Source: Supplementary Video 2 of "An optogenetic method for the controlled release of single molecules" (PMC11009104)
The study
The authors test an optogenetic tool in cultured cells. A protein of interest is fused, through the photocleavable protein PhoCl, to a Golgi-resident anchor protein. Light near 405 nm is meant to cut PhoCl and free the protein from its anchor.

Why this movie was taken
It is part of the test with a generic single-spanning membrane protein, mScarlet-CD4, anchored through PhoCl to the Golgi protein RER (mScarlet-CD4-PhoCl-RER). It was taken after UV illumination; in the matching experiment this was five 5 s pulses of 405 nm laser, with imaging 2 h later. An antibody against mScarlet carrying the dye AF647 is added to the medium of live cells, so it can reach only mScarlet exposed on the outside of the cell. The single grey channel is the AF647 signal, imaged by TIRF microscopy, which shows only a thin layer next to the coverslip. The cell is most likely CV-1 (the caption does not name the line). 100 frames; frame interval not stated. Scale bar 10 µm.

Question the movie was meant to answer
After UV illumination, is antibody signal seen at the cell surface, how is it distributed, and what does it do over time?

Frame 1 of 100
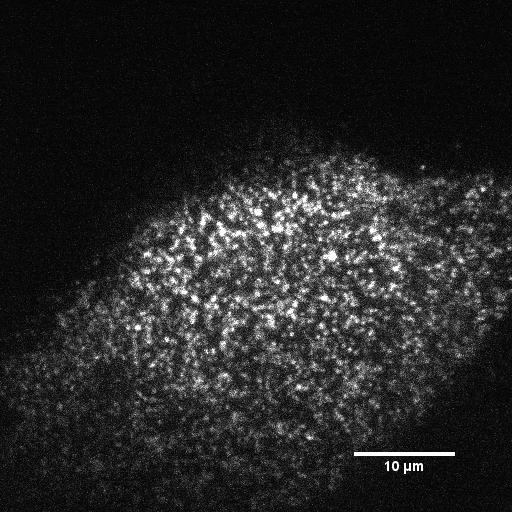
The system is a cultured cell, probably CV-1, whose secretory pathway has been put under light control. CD4 spans the membrane once and, when free, would normally pass from the ER through the Golgi to the plasma membrane. Here PhoCl links it to RER, which should hold it in the Golgi with its mScarlet domain in the lumen, the side that becomes extracellular on delivery. Cutting PhoCl near 405 nm should release mScarlet-CD4 into outgoing carriers. The AF647 antibody cannot cross the membrane, so it tests whether mScarlet has emerged.

In this first frame after illumination, the cell already displays mScarlet outside: antibody fills its footprint while the cell-free glass stays nearly dark, arguing against general sticking to the coverslip. The label forms dense puncta and short, irregular clusters over a weaker haze, with no single concentrated patch. It is strongest across the upper central footprint and fades toward the lower edge, perhaps because membrane-glass distance or antibody access varies. The puncta could be small groups of CD4, clusters crosslinked by the bivalent antibody, coated pits or label just internalised; one frame cannot separate these or show motion. Attributing exposure to cleavage also requires the unilluminated control, since leakage past the anchor would look similar.

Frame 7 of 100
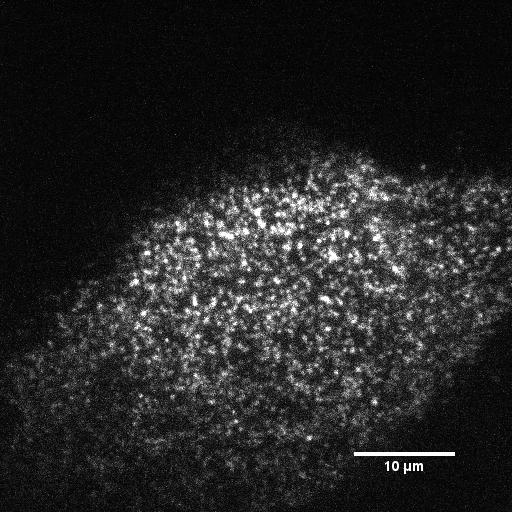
Antibody-labelled mScarlet-CD4 is rearranging within a cell surface whose overall coverage holds steady. The change is gradual: about six in ten puncta, and eight in ten of the brightest, still have a partner within 0.2 µm in the next frame, but by the end of the interval fewer than half of the brightest do. The label keeps the same footprint and is still densest in the upper central part of the cell. Small steps that add up fit CD4 diffusing laterally in the plasma membrane, with many puncta being brief coincidences of several labelled molecules within one blurred spot. Antibody exchange or focal flicker could add to the turnover.

A minority stays put: a bright cluster in the central region and a spot near the lower edge persist throughout. These may be CD4 caught in coated pits, crosslinked patches or antibody stuck to the glass beneath. A spot on bare glass beside the cell also holds position, so stage drift does not explain the reshuffling.

The first note's suggestion of coated pits or fixed clusters therefore fits the persistent minority best. No directed tracks suggest vesicle transport, and without a frame interval the diffusion rate per second stays unknown.

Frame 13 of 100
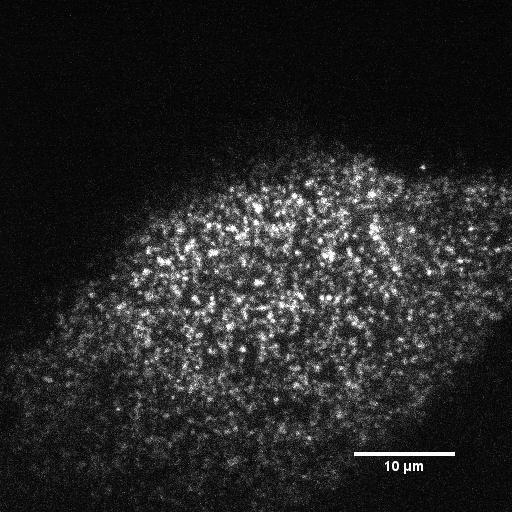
Surface mScarlet-CD4 keeps reshuffling in small steps: puncta usually persist to the next frame, yet over the whole interval most of them change, while the labelled footprint stays the same. Total label has slipped by about 2% since the start, so delivery or new antibody binding is not outpacing loss or bleaching.

The membrane is not uniform beneath this turnover. Label recurs along a short oblique line in the right-central part of the cell and in a loose row across its middle, and several clusters hold position, including the bright central one. Label therefore stays put, or returns to the same places, at more sites than the first frames suggested. The line and row could be membrane held closer to the glass, which TIRF would brighten, or places where cortical actin or adhesions slow CD4; without a membrane or actin marker, these remain guesses. Coated pits could explain isolated clusters but less readily a line.

No cluster makes a clear directed run or brightens and then spreads like a fusing carrier.

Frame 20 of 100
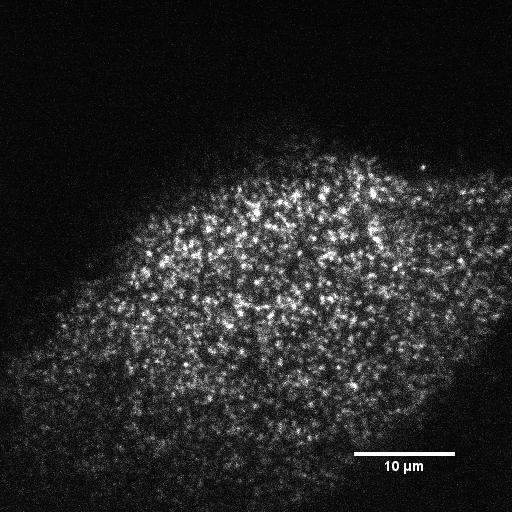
Surface mScarlet-CD4 remains mobile overall, but some of it is organised along a lasting linear structure. Within the row across the middle of the cell, label now traces a thin, slightly bent line several micrometres long. It is broken into dots at first and clearest in the later frames, while neighbouring puncta keep changing. A few evenly spaced puncta lie roughly in line with it and hold position for most of the interval.

A line this long and stationary is unlikely to be a chance alignment or a moving carrier. It is probably a membrane fold or ridge against the glass, or CD4 slowed along an underlying fibre; a surface-connected tubule is also possible.

The bright central cluster becomes weaker and looser but stays clearly brighter than its surroundings, so it is less likely to be one clump of antibody stuck to glass and more likely a site where CD4 gathers loosely. The upper part of the oblique line persists while its lower part breaks up, so confinement there is also partial. Total label is now about 4% below the start, which bleaching could explain.

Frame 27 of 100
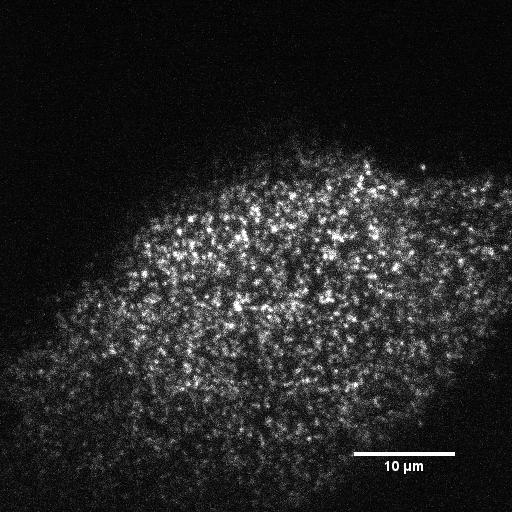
Surface mScarlet-CD4 keeps redistributing within an unchanged footprint, while the line across the middle of the cell proves both lasting and changeable. Its straight part holds position throughout and becomes more continuous, with label gathering in a bright knot at its left end. Its right end bends upward as a thin arm, clearest midway through the interval and mostly lost by the end. A changing end on a fixed base fits a flexible membrane ridge or surface-connected tubule better than CD4 slowed along a rigid fibre, although chance alignment of mobile puncta could have made the arm.

The oblique line shrinks mainly to its upper cluster.

The bright central cluster stays at the same site with varying brightness: it may be a long-lived trap where molecules exchange, a patch of membrane held closer to the glass, or partly fixed antibody. No fusion-like burst or directed carrier run is evident.

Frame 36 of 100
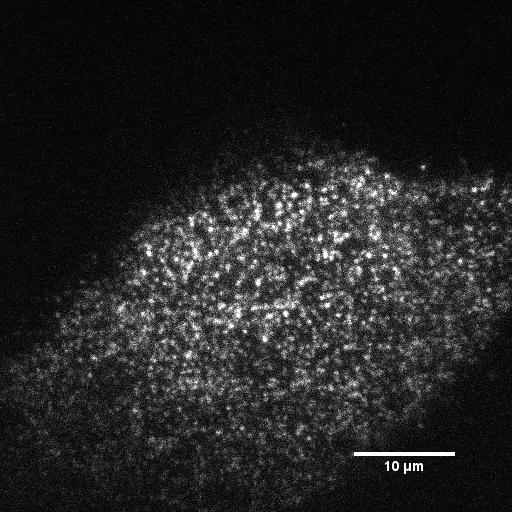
Surface mScarlet-CD4 keeps reshuffling, yet the membrane beneath it imposes lasting structure. The line across the middle of the cell becomes more dotted midway through the interval, then at the same place becomes a thinner, more continuous line about 5 µm long, the sharpest it has been so far. CD4 molecules, or label bound to them, therefore probably exchange along a feature that outlasts any one group of them, although small changes in its distance from the glass would also make it fade and return. The knot at its left end loosens. The upward arm at its right end comes back as a short hook, which makes chance alignment less likely.

Near the upper margin, puncta outline a ring about 2.5 µm across around a dim patch, perhaps membrane lifted from the glass or a zone that excludes CD4. The bright central cluster breaks into separate dots at the same site, favouring a trap with exchange over one fixed clump. Coverage is unchanged, total label is now about 6% below the start, and no burst suggests carrier fusion.

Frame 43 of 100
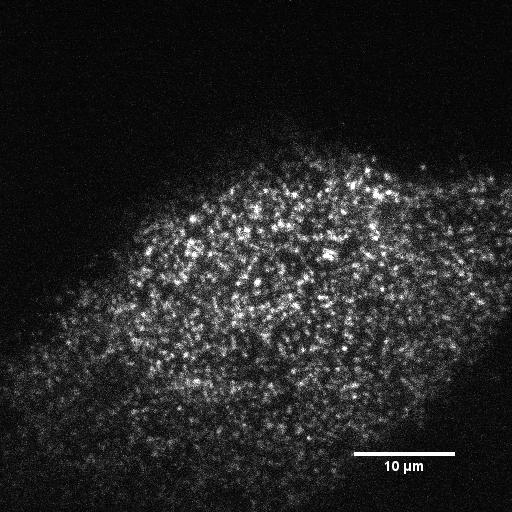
Surface mScarlet-CD4 keeps reshuffling within the same footprint, but where it concentrates is shifting. The bright central cluster, split into dots at the start, regathers at the same site into a compact bright patch that lasts to the end. Label also accumulates in a tight patch near the upper left margin in the later frames. Regrouping at a fixed site strengthens the case for a trap where CD4 exchanges, such as a coated structure or cortical corral, although antibody crosslinking could also build such patches. A single compact spot between them stays fixed throughout, so it may be a more stable assembly or antibody stuck to glass.

The line across the middle loses its thin, straight form, tilts upward at its right end, and finishes as a looser dotted band, consistent with a flexible membrane feature. The ring near the upper margin dissolves within the first few frames, so whatever produced it was brief, and chance arrangement remains possible. The upper central part, the brightest at the start, has dimmed by about 12%, while the lower part has hardly changed, so the gradient across the cell is flattening. No patch spreads outward like a fusing carrier.

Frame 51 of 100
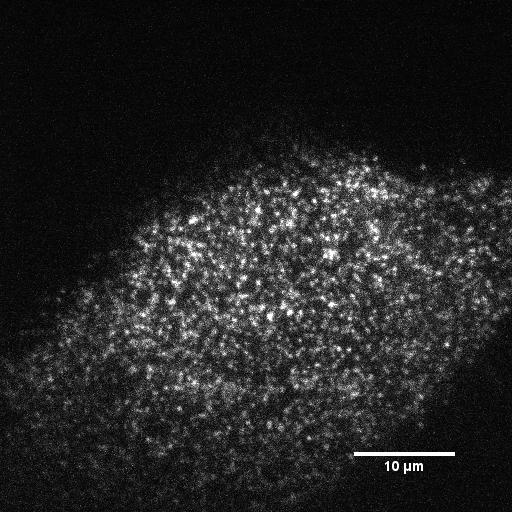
Surface mScarlet-CD4 keeps moving between loose groupings, and several concentrations noted earlier come apart while the footprint stays the same. The patch near the upper left margin opens into a loose, partly ring-like group and then disperses, whereas a compact spot at the cell edge just above it holds its place throughout. Such dispersal argues against a permanently crosslinked antibody aggregate and suggests a reversible gathering of CD4, though its cause remains unknown.

The bright central cluster also loosens into separate dots midway, then regathers, smaller, at the same site, which never drops to the level of its surroundings. This second cycle supports a lasting local site whose contents rearrange; one coated pit pinching off would not readily explain the return.

The band across the middle loses its linear order, leaving scattered bright puncta by the end. A different line appears briefly instead: near the lower left of the labelled area, puncta align into a streak about 4-5 µm long midway, then break up again. Linear order is therefore not confined to one place, though so short-lived a streak could be partly chance. The upper cluster of the oblique line remains. Slow dimming continues, and nothing resembles carrier fusion or directed transport.

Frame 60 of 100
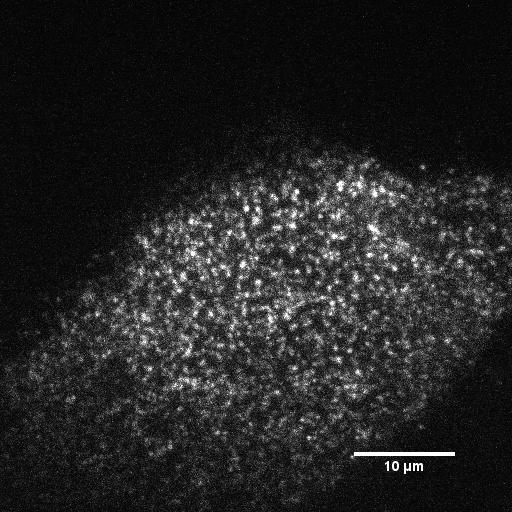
Surface mScarlet-CD4 keeps reshuffling, but linear organisation returns across the middle of the cell and now has more than one direction. A thin tail 2-3 µm long first extends downward from a bright knot lying just below the middle of the old line, then shortens. Later, label traces a band along roughly the old line, with a steep row of puncta rising near its left end, and by the end a curved segment remains toward its right. The band had therefore not permanently disassembled.

Lines that bend and change this quickly fit flexible membrane folds or surface-connected tubules moving in and out of the TIRF layer. Endosomal tubules carrying internalised antibody are also possible, and with so many mobile puncta nearby the fainter rows could be chance alignment.

The bright central cluster splits into four to six small dots that hold the same site to the end, dimmer than before but still standing out, so the site persists while its contents rearrange. The upper cluster of the oblique line stays compact and bright. The upper central part of the cell is now about a fifth dimmer than at the start and the lower part only about 3%, too uneven for a uniform loss. No fusion-like burst is evident.

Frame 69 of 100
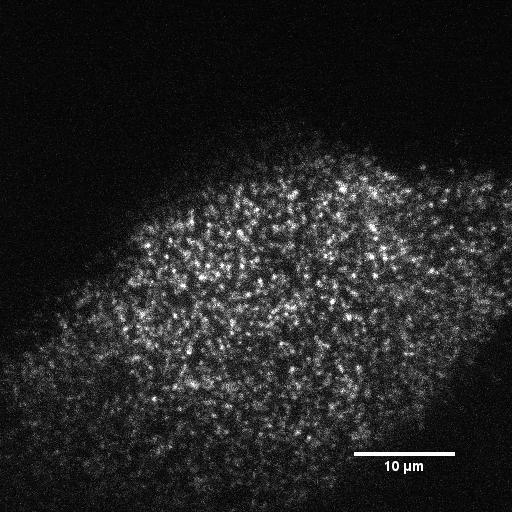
Surface mScarlet-CD4 keeps redistributing over the same footprint, and the structure across the middle of the cell changes form again. The curved segment seen at the start spreads into a diffuse patch within a few frames. Label then regathers at nearly the same place into a short, dotted oblique band that lasts to the end. A lasting site with changing shape still fits a flexible fold or surface-connected tubule, but the diffuse phase could equally be a small area of membrane settling closer to the glass, where TIRF brightens it.

The upper cluster of the oblique line persists, and a loose row of puncta reappears below it, so confinement there is partly renewable. A compact spot near the upper margin also stays put. The bright central site keeps its group of small dots for most of the interval, and they loosen only near the end, so it is weakening but not empty.

The label is clearly dimmer than at the start: about 12% over the cell and 22% in its upper part, with almost no loss lower down. Bleaching where the evanescent light is strongest would do this, as could membrane there lifting slightly off the glass or local CD4 loss. No fusion-like burst or directed carrier run appears.

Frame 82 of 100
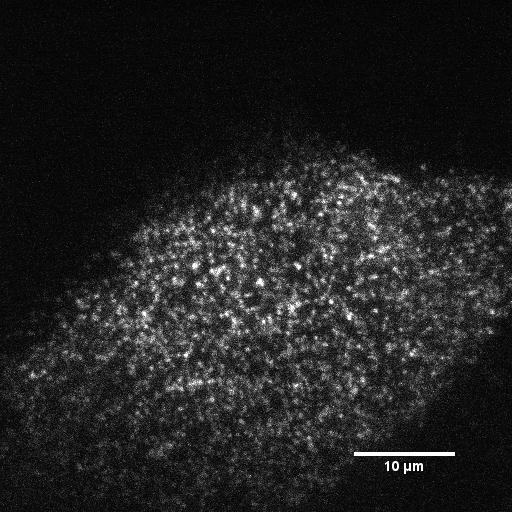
Surface mScarlet-CD4 keeps moving over the same footprint, and label returns to sites where it gathered before. The bright central site, loosened to faint dots, draws together again early in the interval into a small compact clump, then eases back into a few dots. It has now split and regathered several times without moving, as expected of a fixed trap or a patch of membrane held close to the glass.

Near the lower left of the labelled area, a dense cluster at the start gives way in the second half of the interval to a weak, nearly straight streak about 4-5 µm long. A similar, sharper streak formed there between frames 43 and 51, so the place may favour linear gatherings. No tip moves along it, which fits a membrane fold or CD4 slowed along a cortical fibre better than an arriving carrier, but it is faint enough to be partly chance alignment.

The oblique band across the middle becomes diffuse, gathers into a compact knot, and then loosens. A short row to its right recurs at nearly the same place, ending beside a persistent bright spot. A steep row in the upper left part forms and is largely gone by the end.

The upper part has lost about 27% of its label signal since the start, the lower part about 4%. No fusion-like burst is evident.

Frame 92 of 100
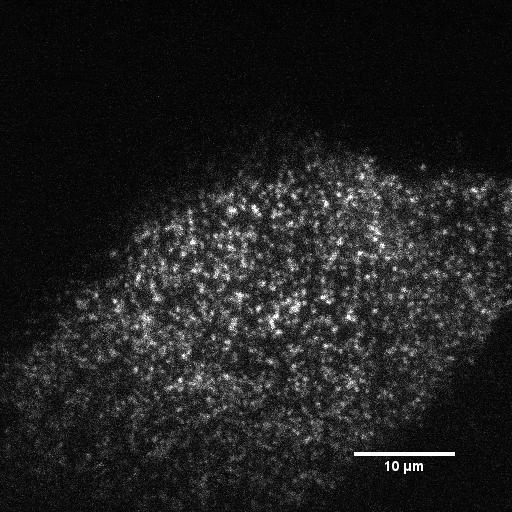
Surface mScarlet-CD4 keeps moving over the same footprint, and two line-forming sites now change in opposite ways. Across the middle of the cell, label spreads from the loosened knot back into a short oblique band. Its lower end then brightens into a small hook, and the band stays, more strongly labelled, to the end. The bright spot just beside it hardly moves, so stage drift does not explain the change. This renewal at one site again favours a membrane feature that outlasts the CD4 passing through it.

The weak streak at the lower left instead becomes dotted, then widens into a diffuse patch at the same place. A fold flattening against the glass, CD4 spreading from a weak barrier, or a chance row dissolving could all do this, and they cannot be told apart here.

Several bright puncta in the upper central area disperse, while the upper cluster of the old oblique line persists. Dimming continues at the same slow pace, again mainly in the upper part, and no fusion-like burst appears.

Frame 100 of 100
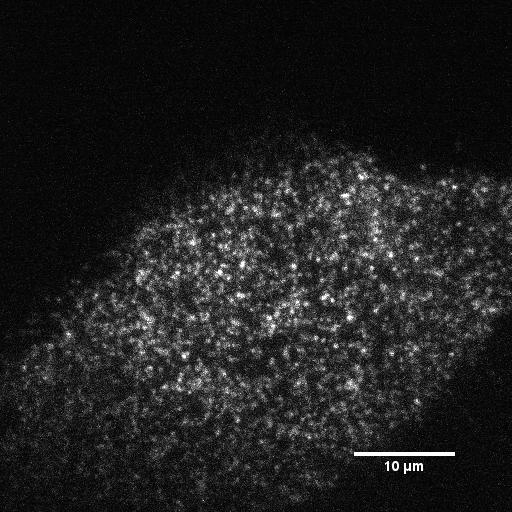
Surface mScarlet-CD4 keeps moving to the end of the movie, over an unchanged footprint. The oblique band across the middle of the cell loses its bright hook within the first few frames and becomes a wider, weaker band at the same site, while the bright spot beside it stays fixed. The upper cluster of the old oblique line loosens into a faint, steep row of dots. The lower-left patch stays diffuse.

Overall, the cell displays mScarlet outside as widespread, mostly mobile puncta, with a minority of persistent spots and recurring linear sites. As a group of puncta fades from one place, its label spreads outward with no preferred direction, at roughly 0.01 µm² per frame. That is lateral diffusion, rather than antibody binding and unbinding in place. Other receptors move at about 0.1 µm² per second (MET in HeLa cells, PMC5586345), so the movie probably lasts only about ten seconds, longer if antibody crosslinking slows CD4. That would be too short to see much delivery or uptake, and no large fusion-like burst was evident.

The label ends about 19% dimmer overall, 32% in the upper part and 6% in the lower. Bleaching under stronger light there is the likeliest cause. Linking the exposure to PhoCl cleavage still depends on the unilluminated control.

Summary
RER should hold mScarlet-CD4 in the Golgi until light near 405 nm cuts PhoCl. Freed CD4 can then travel to the plasma membrane, where its mScarlet domain faces outward and can bind the antibody, which cannot cross the membrane. The steps before surface exposure lie outside this movie.

The cell already displays mScarlet at frame 1, as dense puncta over a weaker haze, strongest in the upper central part. To frame 100 the footprint holds while puncta shift in small steps: about six in ten can be matched to the next frame, about three in ten six frames later. The label spreads outward as groups fade, with no preferred direction, so CD4 is diffusing laterally. Some sites last longer. A bright central cluster splits and regathers (strongest near frame 44, again near 51 and 70-73) and never quite vanishes. An oblique line shrinks to a compact upper cluster that loosens by frame 100. A line across the middle is clear from about frame 8 to 38, sharpest at 32-36; later bands there are looser. The label dims steadily, by about 19% overall, 32% in the upper part and 6% in the lower, so the gradient flattens. No large fusion-like burst or directed carrier run was evident; small fusions could be hidden among the puncta.

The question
The movie answers this partly. Antibody signal is present on the illuminated cell from frame 1, spread across the footprint as puncta and haze, while bare glass stays nearly dark apart from isolated spots. Frames 1, 20, 43, 69 and 100 show the same footprint with different local patterns, so the surface pool is widespread and mostly mobile, with some lasting or recurring sites. That part is clear. The movie cannot show that light caused the exposure, because it has no view before illumination or of an unilluminated cell. Nor does it show arrival at the surface. Diffusion is roughly 0.01 µm² per frame; without a frame interval it cannot be given per second. If CD4 moves like other receptors, at about 0.1 µm² per second (PMC5586345), the whole movie lasts only about ten seconds, so little delivery or uptake would be expected. Some label could be just internalised.

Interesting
First, label forms a line about 5 µm long across the middle of the cell (frames 8-38), and weaker lines later there (frames 60, 69 and 92) and at the lower left (frames 46-47). These may be flexible membrane folds or surface-connected tubules, or CD4 slowed along cortical fibres. The first line is fairly certain; the later ones are hard to tell from chance alignment of mobile puncta. Imaging a membrane dye and an actin marker alongside, with an acid wash to strip surface antibody, would help separate them.

Second, the central cluster breaks into dots and regathers at one site several times. It could be a trap, such as a coated structure or cortical corral, whose CD4 turns over, or membrane held closer to the glass: uneven membrane alone can make proteins look clustered (PMC11217499). I am fairly confident of the regathering but unsure of the mechanism. A membrane dye, clathrin co-imaging, single-molecule tracking and monovalent Fab, to exclude crosslinking, would test this.

Third, the dimming is uneven: the brightest zone loses about half its signal while the lower cell barely changes. Bleaching where the evanescent light is strongest is the likeliest cause, but membrane lifting off the glass or local CD4 loss would look similar. Varying the laser exposure, or blocking endocytosis, would distinguish them.

